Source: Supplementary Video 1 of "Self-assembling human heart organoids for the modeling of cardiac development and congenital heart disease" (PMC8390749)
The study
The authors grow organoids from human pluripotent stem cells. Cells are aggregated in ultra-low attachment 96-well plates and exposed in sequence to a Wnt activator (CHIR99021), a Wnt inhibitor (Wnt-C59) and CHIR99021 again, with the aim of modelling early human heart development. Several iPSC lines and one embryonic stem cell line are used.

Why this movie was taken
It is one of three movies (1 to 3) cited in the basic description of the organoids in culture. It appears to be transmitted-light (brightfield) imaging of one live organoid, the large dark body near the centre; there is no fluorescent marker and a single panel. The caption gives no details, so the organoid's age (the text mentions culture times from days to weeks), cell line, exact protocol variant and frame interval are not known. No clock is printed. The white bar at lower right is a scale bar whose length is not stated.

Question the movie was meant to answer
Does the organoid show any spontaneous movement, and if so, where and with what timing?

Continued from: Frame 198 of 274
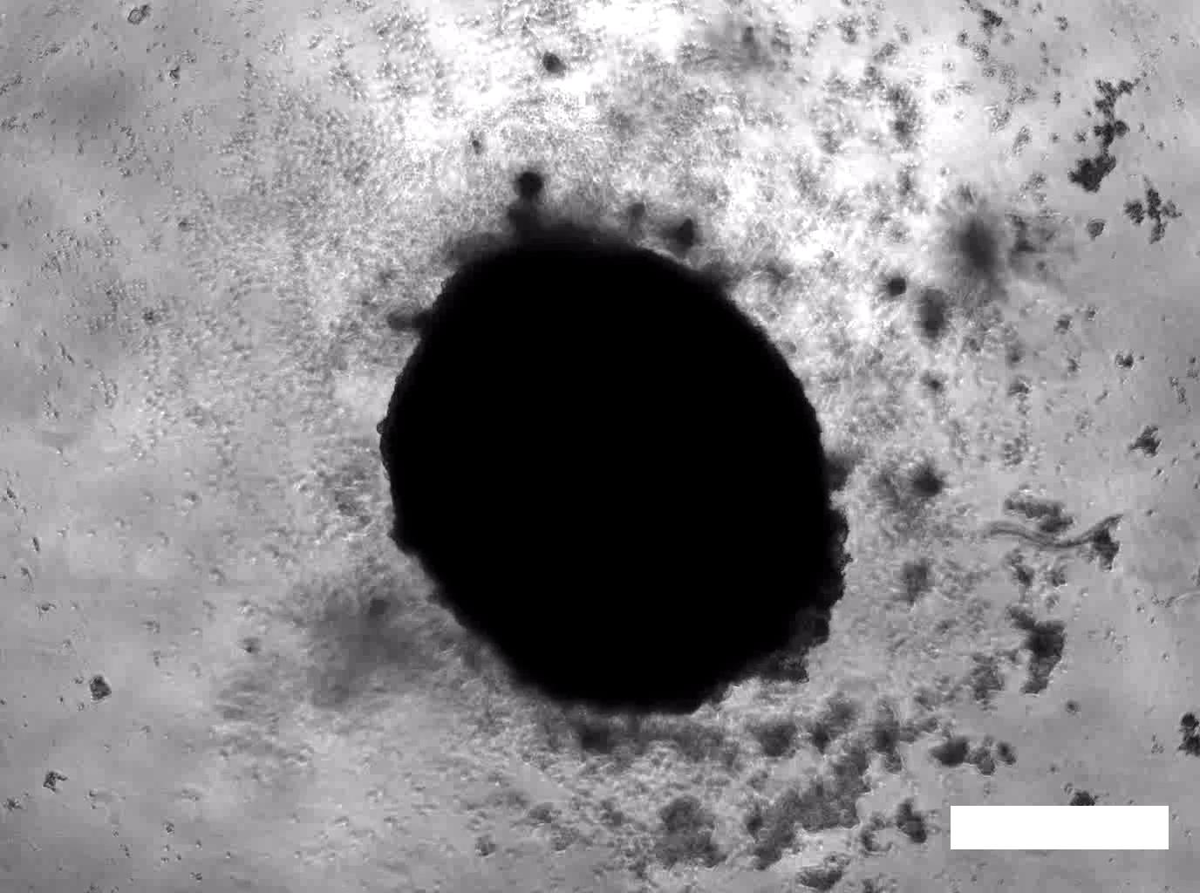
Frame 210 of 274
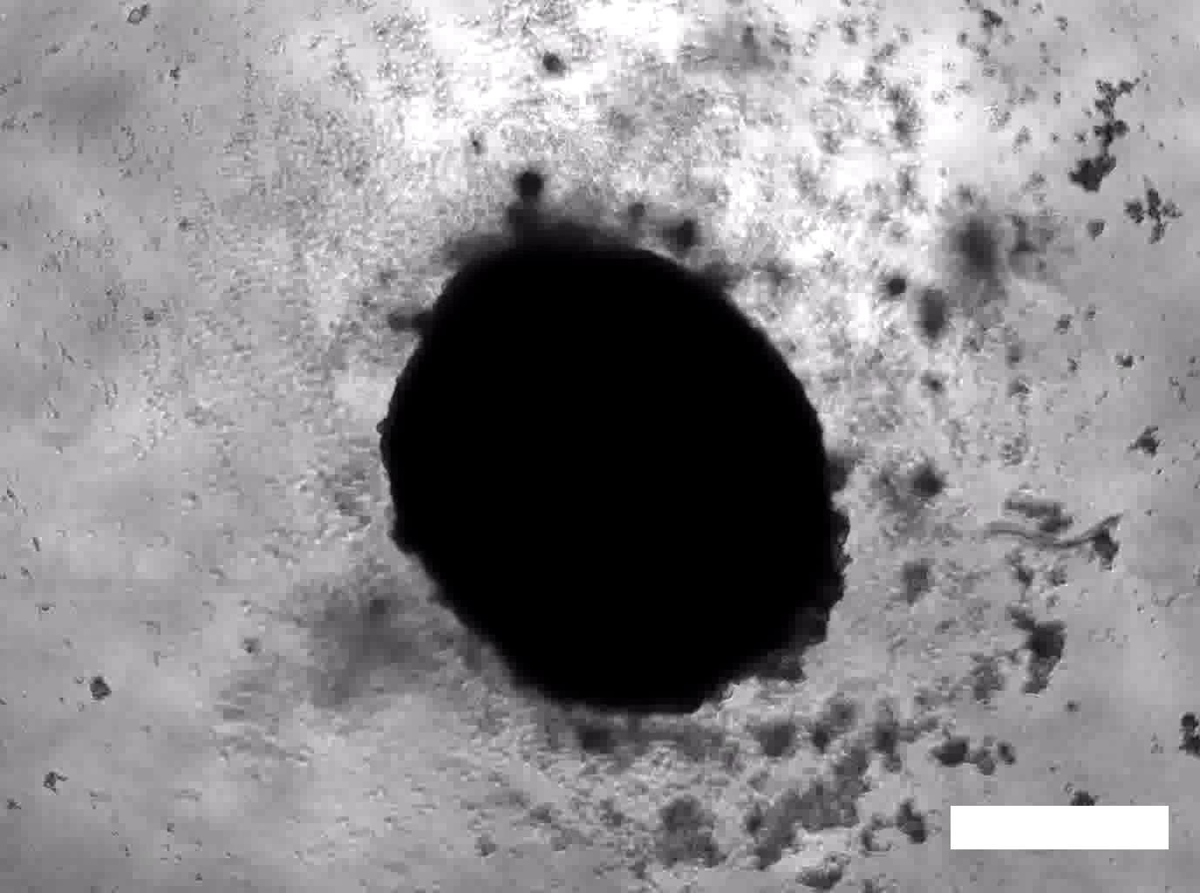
The organoid carries its eighth contraction through at the predicted moment. The side flank above the ragged flank is drawn in at frame 199 as the upper margin starts to follow. The upper margin is deepest at 200 to 202, with the gap along the upper shoulder reopened, while the side flank has already returned by 202. The opposite flank and side bump are pushed outward and the surrounding loose clumps stay still. The upper margin is more than halfway back by frame 204 and close to rest by frame 210; softened image quality exaggerates the last part of the return.

This gives a seventh interval of roughly 25 to 26 frames, so the pacemaker-like cardiomyocytes probably keep recruiting the same muscle without a missed or early beat. Each region shortens within about two frames, but neighbouring regions do so in turn, crossing from the side flank to the far upper side in one to two frames. That fits excitation handed on through gap junctions, although the delay also contains mechanical drag and cannot be read as conduction time.

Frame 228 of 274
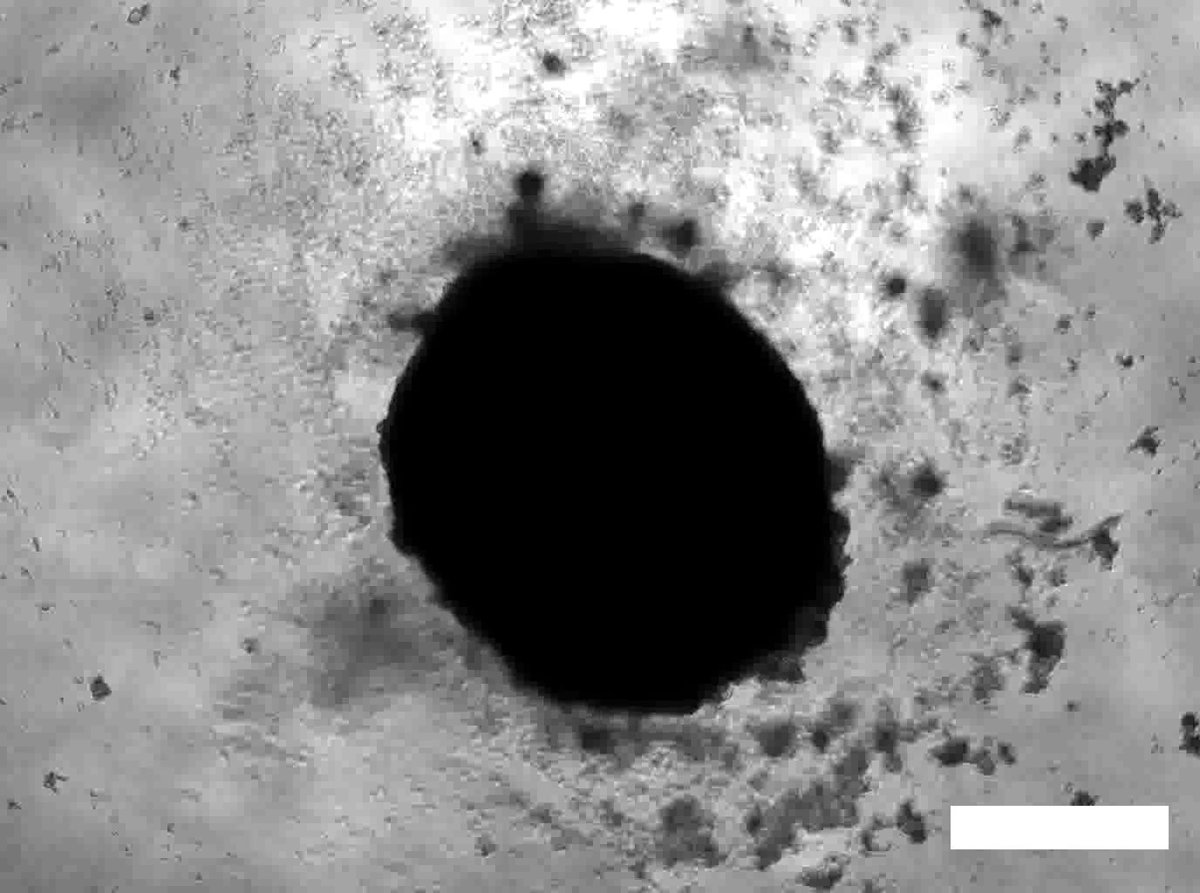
The organoid rests after its eighth contraction and contracts a ninth time. Its upper margin holds its resting line through frame 224. The lower pole beside the ragged flank dips at frame 222, the side flank above it is drawn in at 224 to 225, and the upper margin retracts from 225, deepest at 226 to 227. By frame 228 it is easing back. The opposite flank and side bump move outward, and the loose surrounding clumps stay in place.

The onset again falls in the predicted window. From the first pull to this one, eight intervals average about 25.6 frames and differ by about one frame at most. Such constancy suggests that the pacemaker-like cardiomyocytes return to threshold at a stable rate, with their membrane currents and calcium stores recovering similarly each time. An outside rhythmic disturbance is less likely, since it should also jostle the loose material. The next pull of the upper margin should begin near frames 250 to 251.

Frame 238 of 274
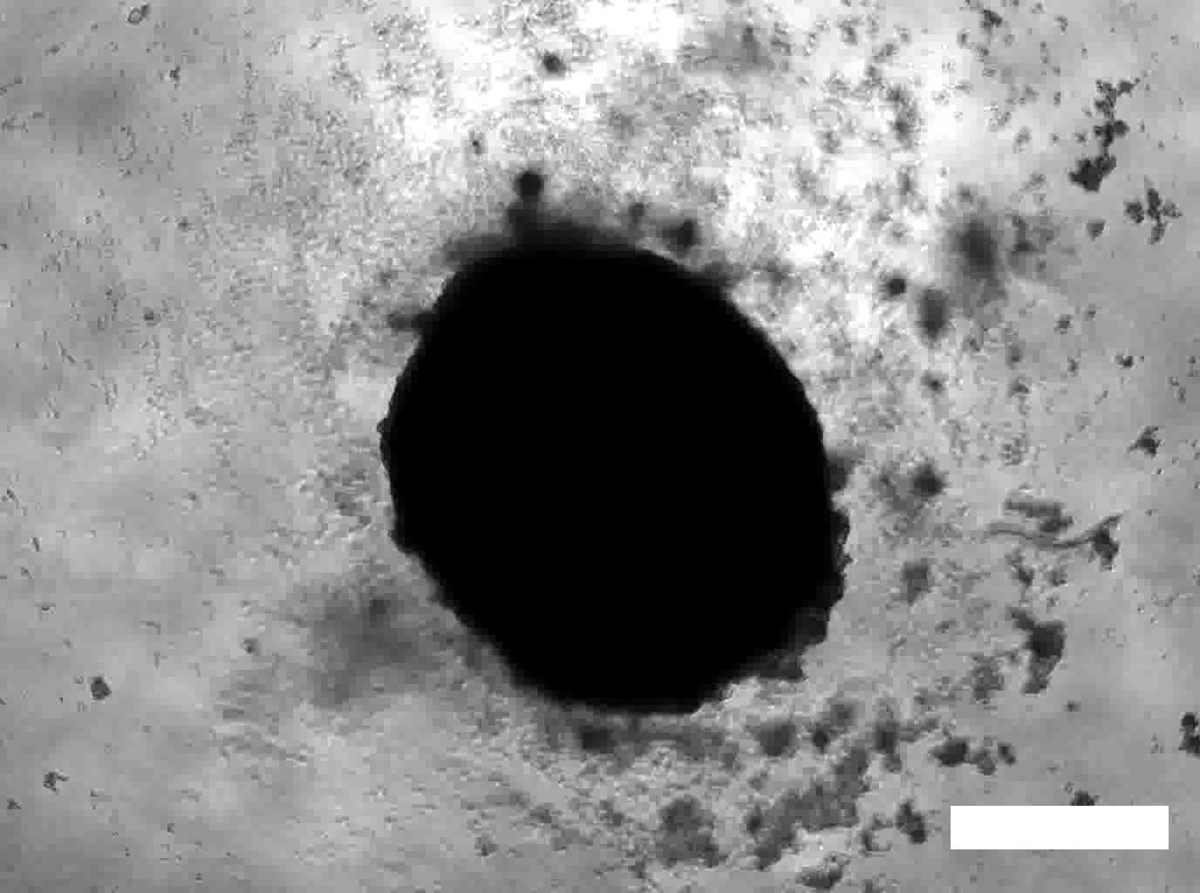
The organoid relaxes from its ninth contraction. Its upper margin, still drawn inward at frame 228, is more than halfway back at 229 and has recovered most of the distance by frame 231, so the gap along the upper shoulder narrows again. The opposite flank, pushed outward during the pull, settles back in the same frames. Any further movement to frame 238 is very small, close to the variation between neighbouring frames, and no new pull interrupts the recovery.

The quick recovery matches earlier beats, so relaxation looks as repeatable as the onsets. In the cardiomyocytes, calcium is probably falling as SERCA and the sodium-calcium exchanger clear it, and fewer myosin heads remain bound to actin. Both sides of the organoid return together, which suggests that elastic recoil of the non-muscle tissue, or the body settling back in the well, shares in restoring the shape. The edge cannot separate these from calcium removal. The early part of the next pause should be quiet.

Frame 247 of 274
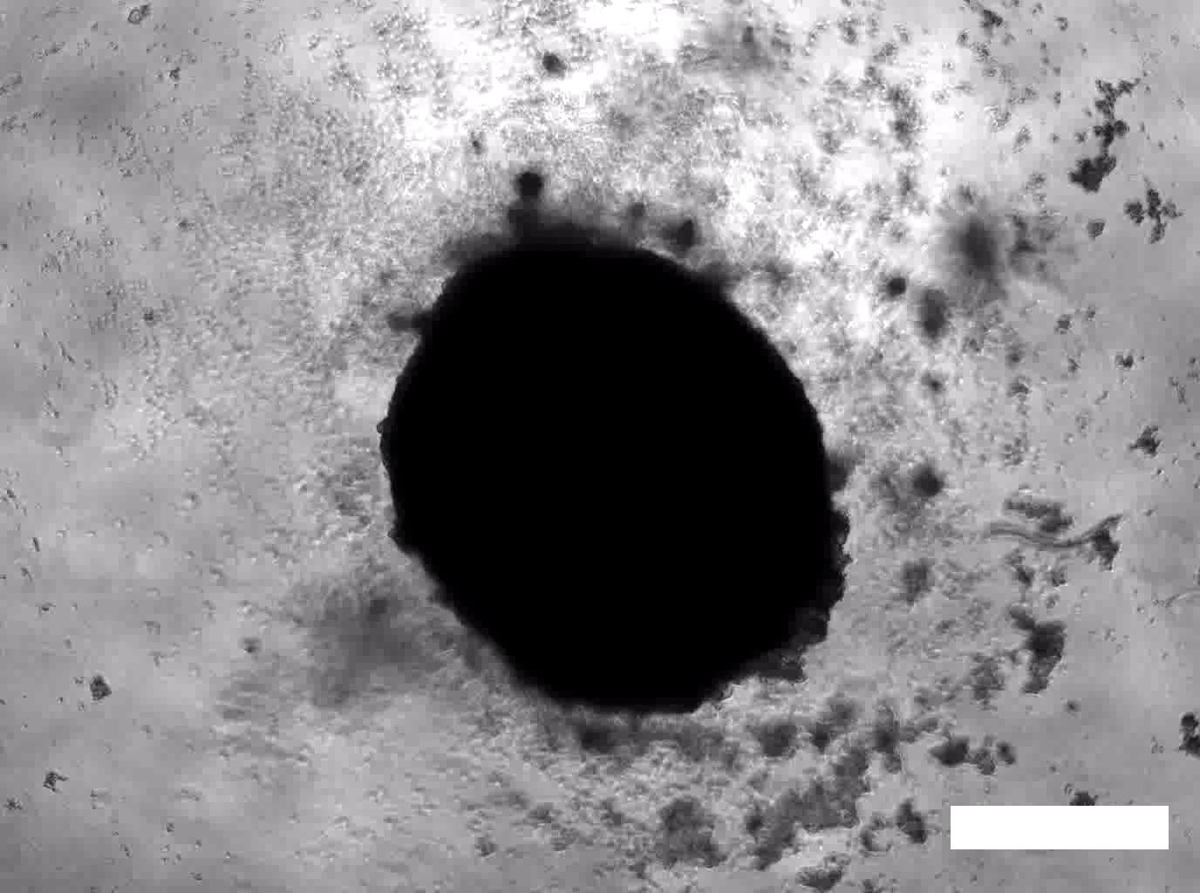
The organoid rests between its ninth contraction and the next one due. Its upper margin and shoulder hold the same outline from frame 238 to frame 247, with no shift beyond the variation between neighbouring frames, and the side bump, ragged flank and attached clumps also stay in place. The picture sharpens around frame 241, but the edge does not move with it.

The outward movement was therefore essentially over by frame 238, and no early extra pull appears in this pause. The muscle that moves this edge has probably regained excitability well before now, so what delays the next beat is more likely the time pacemaker-like cardiomyocytes need to depolarise to threshold than a lingering refractory state. Because the predicted onset is frames 248 to 251, this stillness fits the rhythm but does not test it; the next few frames will.

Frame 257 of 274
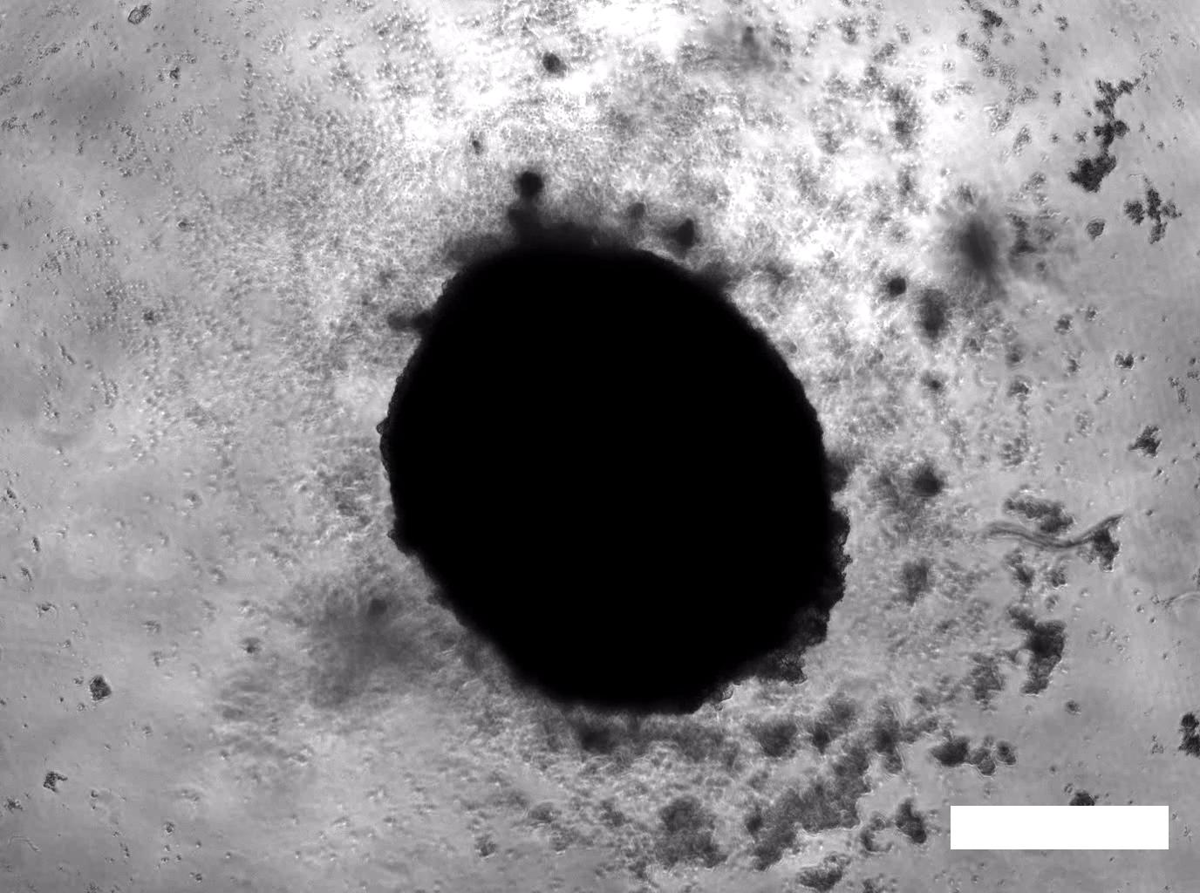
The organoid contracts a tenth time, at the predicted moment. The lower pole beside the ragged flank draws in at frame 248, the ragged clumps are pushed outward, and the side flank above them pulls in from 249 to 251. The upper margin follows from frame 250, is deepest at about 252 to 253 with the shoulder gap reopened, and is most of the way back by 256. The loose surrounding clumps stay put.

Nine intervals average about 25.6 frames with no sustained speeding or slowing, so the pacemaker-like cardiomyocytes probably keep a stable rate throughout. Living tissue barely changes volume during a beat, so material drawn in must go elsewhere. The opposite flank and side bump do bulge outward as the upper margin retracts, and the silhouette shrinks by less than 1%. Much of the beat is therefore a shift of the body away from the retracting side, with shortening that travels round the margin on top of it. Squeezing of hidden soft tissue or a cavity and rocking in the well could both produce the shift.

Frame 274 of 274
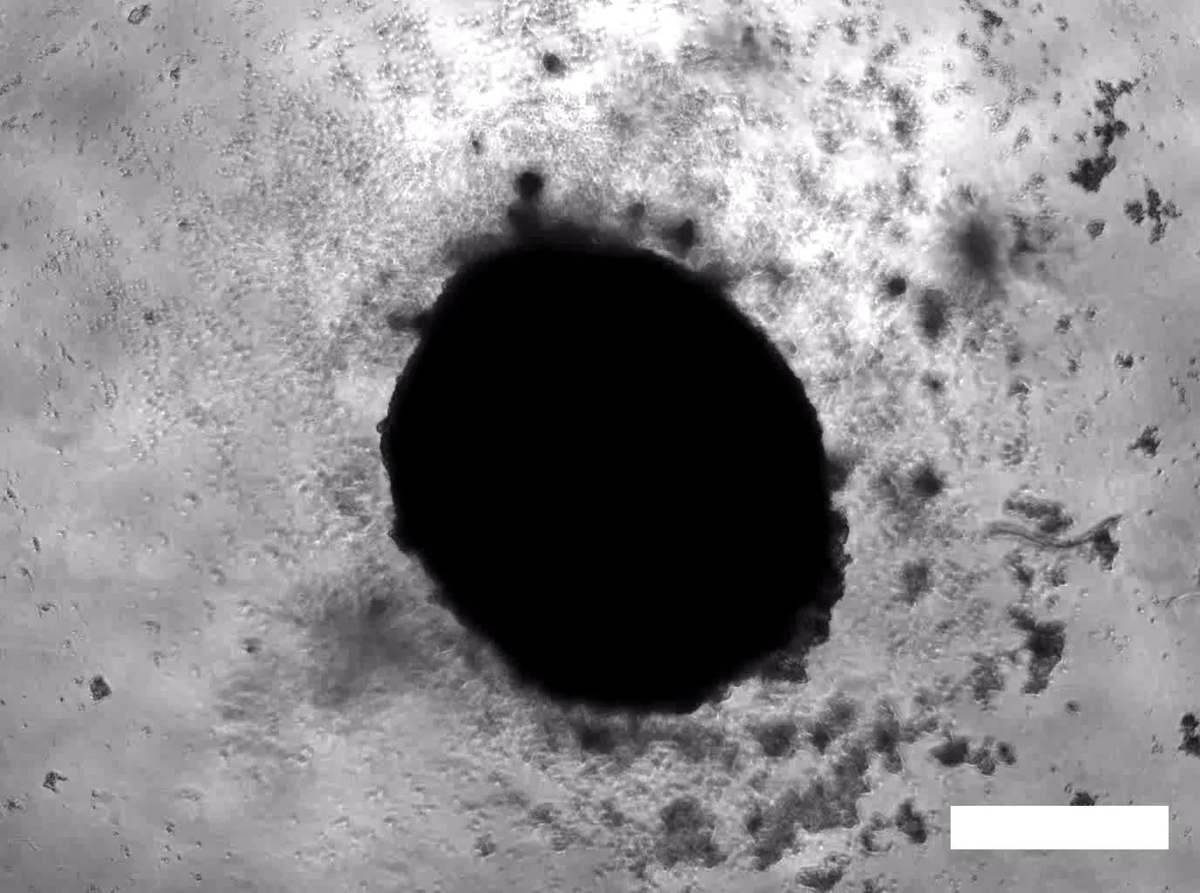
The organoid finishes relaxing from its tenth contraction, rests, and begins an eleventh just as the movie ends. Its upper margin is within a small fraction of its resting line by frame 258 and shows no clear movement through frame 271. At frame 273 the lower pole beside the ragged flank draws in and the ragged clumps shift outward; at 274 the side flank just above them starts to pull in, while the upper margin is still at rest. These are the first steps of the earlier beats, and they come about 25 frames after the same steps of the tenth.

Over the whole movie the organoid moves spontaneously: ten complete beats of similar depth, recurring about every 25.6 frames, each sweeping from the ragged end to the far upper side while the opposite flank is pushed outward. This fits coupled cardiomyocytes driven by one stable pacemaker-like group, with calcium probably cleared between beats. The silhouette suggests but cannot prove where excitation starts, and gives no force. Without the frame interval, the rhythm cannot be converted into beats per minute.

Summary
The organoid shortens rhythmically without visible outside triggering. This fits immature human cardiomyocytes in which pacemaker-like cells reach threshold, gap junctions spread excitation, calcium rises and sarcomeres shorten; none of these steps is visible without a reporter. Its upper margin pulls inward ten times, with onsets near frames 20, 45, 71, 97, 122, 148, 173, 199, 225 and 251, and an eleventh beat is starting elsewhere on the margin at frames 273 to 274.

All ten pulls reach similar depth, about 1.5% of the organoid's width. Each follows the same order: the lower pole beside the ragged flank dips, the side flank above it pulls in, then the upper shoulder, the upper margin and finally the far upper side, over about four to five frames. The opposite flank and side bump are pushed outward, while the loose material stays still, so stage motion is excluded. The upper margin stays strongly retracted for about four frames, and the whole movement takes about 10 of each 25 to 26. The margin returns to the same resting line, with no lasting shortening.

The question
Yes, the organoid moves spontaneously, and the movie shows this clearly. The movement is largest at the upper margin and shoulder but involves most of the outline, inward on one side and outward on the other. The timing is regular: about 25.6 frames between beats, varying by about one frame, with no missed or extra beat. Frames 17 to 26, 94 to 103 and 248 to 257 show the full sequence well.

The answer about place is partial. The opaque body hides internal muscle, and the edge shows when tissue moves, not when it is excited. The first movement near the ragged end suggests that the beat starts on that side but does not prove it. The frame interval is missing, so there is no rate in beats per minute. Cardiac identity is inferred from the protocol and the rhythm.

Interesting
1. The beats are nearly constant in interval, depth and order. One dominant pacemaker-like group probably captures the moving muscle every cycle, without alternating strong and weak beats. The regularity is near certain, the single-pacemaker reading moderately so. Fast calcium or voltage imaging would locate the origin; ivabradine, which blocks the funny current, would test that current's contribution.

2. The retraction sweeps round the margin: the side flank has nearly recovered while the upper margin is at its deepest. I am confident of the sequence in all ten beats, not of its cause. It could be a contraction following a wave of excitation, mechanical delay, or rocking of an uneven body. Electrode maps of other beating cardiac organoids found conduction of a few centimetres per second [PMC11838751]; knowing the frame interval and scale bar would show whether this sweep is that fast.

3. The flank opposite the retracting side moves outward and the silhouette shrinks by less than 1%. Displacement of the whole body accounts for much of the movement, but not all of it. Muscle may be concentrated on one side, or the body may be tipped against the well. Turning the same organoid and refilming it, then staining for TNNT2 (muscle) and WT1 (epicardium), would separate these.

